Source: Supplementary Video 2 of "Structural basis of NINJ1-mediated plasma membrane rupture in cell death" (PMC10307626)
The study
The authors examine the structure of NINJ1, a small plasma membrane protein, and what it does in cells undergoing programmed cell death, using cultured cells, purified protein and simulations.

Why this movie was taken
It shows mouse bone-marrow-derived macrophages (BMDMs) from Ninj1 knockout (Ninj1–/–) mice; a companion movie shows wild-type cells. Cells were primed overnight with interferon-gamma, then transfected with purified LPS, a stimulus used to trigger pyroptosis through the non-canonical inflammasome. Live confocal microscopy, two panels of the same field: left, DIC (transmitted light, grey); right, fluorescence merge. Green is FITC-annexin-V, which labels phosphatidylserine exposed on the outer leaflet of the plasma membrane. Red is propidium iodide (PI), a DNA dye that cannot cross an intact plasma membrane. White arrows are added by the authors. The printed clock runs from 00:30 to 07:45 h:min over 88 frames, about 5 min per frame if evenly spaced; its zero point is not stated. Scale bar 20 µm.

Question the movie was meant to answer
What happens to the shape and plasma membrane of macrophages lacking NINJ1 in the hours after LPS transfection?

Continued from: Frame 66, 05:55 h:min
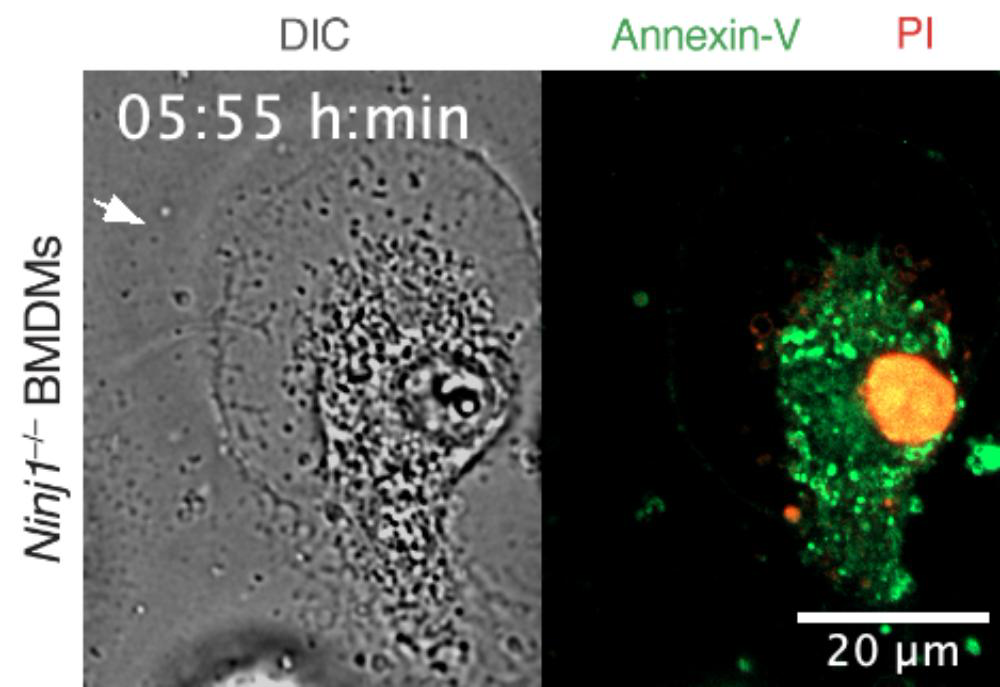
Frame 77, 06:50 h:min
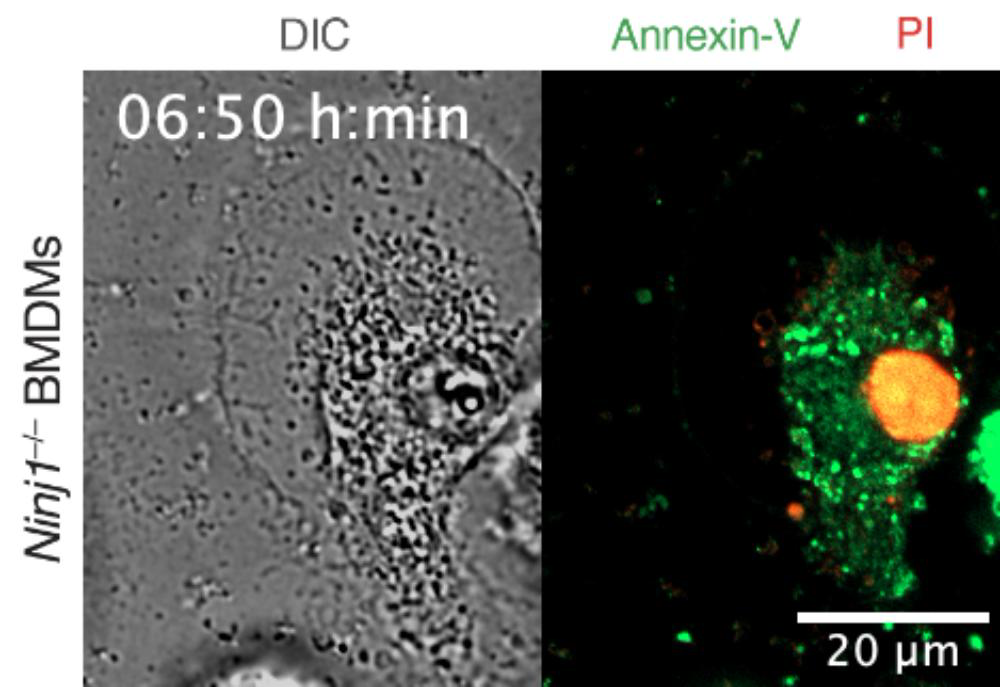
A neighbouring cell, probably the source of the vesicles seen at 05:20–05:55, now appears to lose its own barrier, while the knockout macrophage keeps its balloon five hours after swelling. By 06:05 a rounded, smooth body comes into view beside the nucleus, its annexin-V mostly on the edge and on inner patches. Between 06:20 and 06:30 annexin-V fills its visible part and its texture turns granular. The likeliest reading is that its membrane became permeable enough for annexin-V to reach internal phosphatidylserine, although a shift of the cell into the plane could contribute. Its death route is unknown, and no PI-stained nucleus is in view.

Fine particles multiply across the field after 06:30, some carrying annexin-V or weak PI, probably debris released by dying neighbours.

The macrophage's outline, internal annexin-V and PI-filled nucleus barely change. The balloon's overhanging shadow becomes harder to see by 06:50; slight deflation or focus could explain this, but no tear is evident.

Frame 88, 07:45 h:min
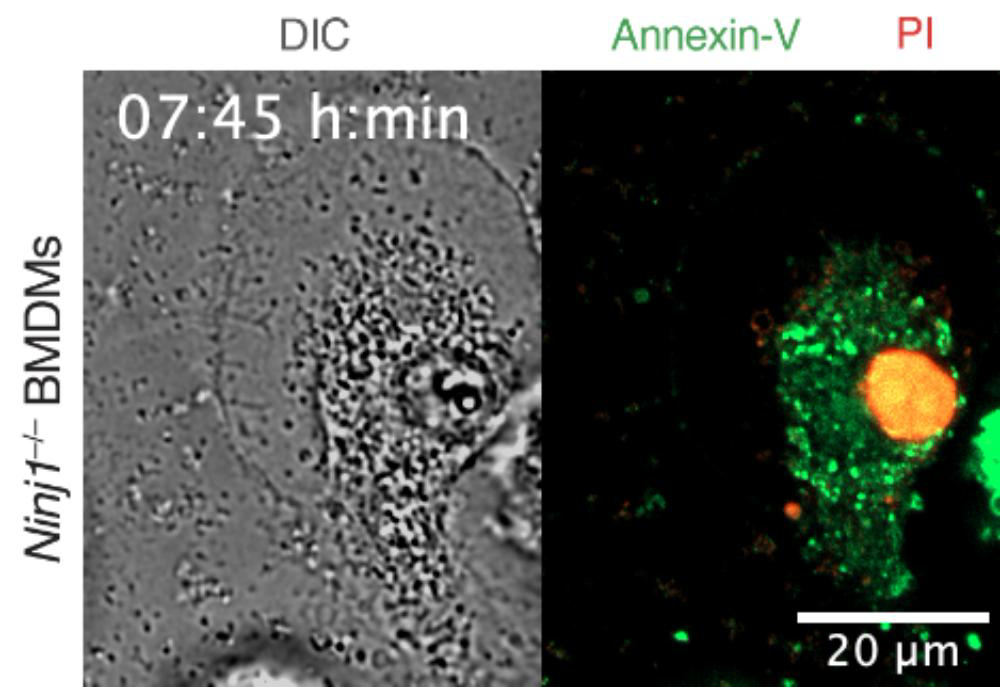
The knockout macrophage ends the movie in the same permeable, ballooned state, with no visible tear six hours after it first swelled. Its broad outline and branched lamella remnants stay in place, though the margin away from the nucleus looks fainter and annexin-V marks it only as scattered dots, some of which are probably settled debris. The outline shows the cell's footprint, not its height, so slow deflation or small breaks cannot be excluded.

The PI-filled nucleus, hollow PI-rimmed vesicles and annexin-V mesh barely change, as expected of a dead cell without transport and with little new binding. The neighbour beside the nucleus also stays filled with annexin-V, which argues against a passing focus shift.

In this cell, permeability, phosphatidylserine exposure and ballooning therefore proceed without NINJ1, while overt rupture is not seen. In the companion movie, a wild-type cell raises several blebs at 01:40 that have flattened by 01:45. The contrast fits NINJ1 acting after gasdermin pores, as does earlier work in which Ninj1-deficient macrophages stayed ballooned and failed to release large proteins (PMC12547243). One cell of each genotype cannot by itself prove the cause.

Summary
LPS in the cytosol activates caspase-11, which cleaves gasdermin D into pore-forming fragments; this is known from other work. Water and ions then cross the plasma membrane, and NINJ1 normally ruptures it later. This Ninj1–/– macrophage stays alive, ruffling and excluding PI until at least 01:25. Annexin-V marks phosphatidylserine at its tail by 01:35, and PI enters the nucleus by 01:40, when ruffling has stopped and the lamella has thinned. By 01:45 two smooth swellings lift off, probably because the actin cortex has failed, and they merge into one balloon by 01:50. The sharp footprint then stays put, but the balloon's out-of-focus edge moves from about 4 µm beyond it at 02:00 to 9 µm at 02:45 and about 10 µm by 03:50, so inflation slows over two hours, probably as membrane tension comes to balance water entry. The nucleus swells too, its area growing by about a quarter between 02:00 and 04:10. The dead cell keeps its outline until 07:45, six hours after ballooning. Inside, annexin-V gathers on clusters around the granular body from 01:45 and slowly fills the juxtanuclear region between about 02:45 and 04:50, probably binding internal membranes reached through pores. A neighbour beyond the tail carries weak annexin-V from 04:05, and another fills with it between 06:20 and 06:30.

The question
Without NINJ1, this macrophage becomes permeable, exposes phosphatidylserine and balloons, but its plasma membrane does not visibly rupture. The 01:40 and 01:45 frames show PI entry, a continuous annexin-V rim (at 01:45) and swelling; 03:10, 05:00 and 07:45 show the lasting outline. In the companion movie, a wild-type cell's blebs, raised by 01:40, have flattened by 01:45. The movie answers the question clearly for the shape of one cell, but only partly for membrane integrity. Neither marker reports loss of large proteins, so small breaks or late deflation could be missed. Other work finds that Ninj1-deficient macrophages stay ballooned and retain large proteins (PMC12547243). Attributing the persistence to missing NINJ1 still needs many cells; gasdermin's role is also inferred.

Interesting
1. The juxtanuclear region reaches half its final annexin-V only at about 03:50, two hours after nearby clusters are labelled, whereas the wild-type cell's interior fills by about 02:25, some 45 minutes after PI entry. Gasdermin pores alone may admit annexin-V slowly and NINJ1 lesions faster, or membranes may expose phosphatidylserine late. I am fairly confident of the delay, not the cause, since only one cell of each genotype is shown. Organelle markers, plus annexin-V added at different times, would separate these.

2. Hollow PI-rimmed vesicles appear by 02:00, and one fills with PI at 02:10–02:15. They could be swollen rough ER carrying ribosomal RNA, with one becoming permeable. This is a tentative identification; an ER-membrane reporter, RNase treatment after permeabilisation and correlative electron microscopy would test it.

3. The annexin-V rim fades steadily from about 02:05, while internal label persists and the balloon still grows, so uniform bleaching is unlikely. Membrane unfolding, loss of lipid or annexin-V, or a changed focal plane could explain it. The wild-type rim also fades, nearly gone by 03:10, so fading by itself indicates neither rupture nor integrity. Z-stacks with a second membrane dye, and a cytosolic fluorescent protein to report leakage, would show whether the balloon stays sealed to large molecules.

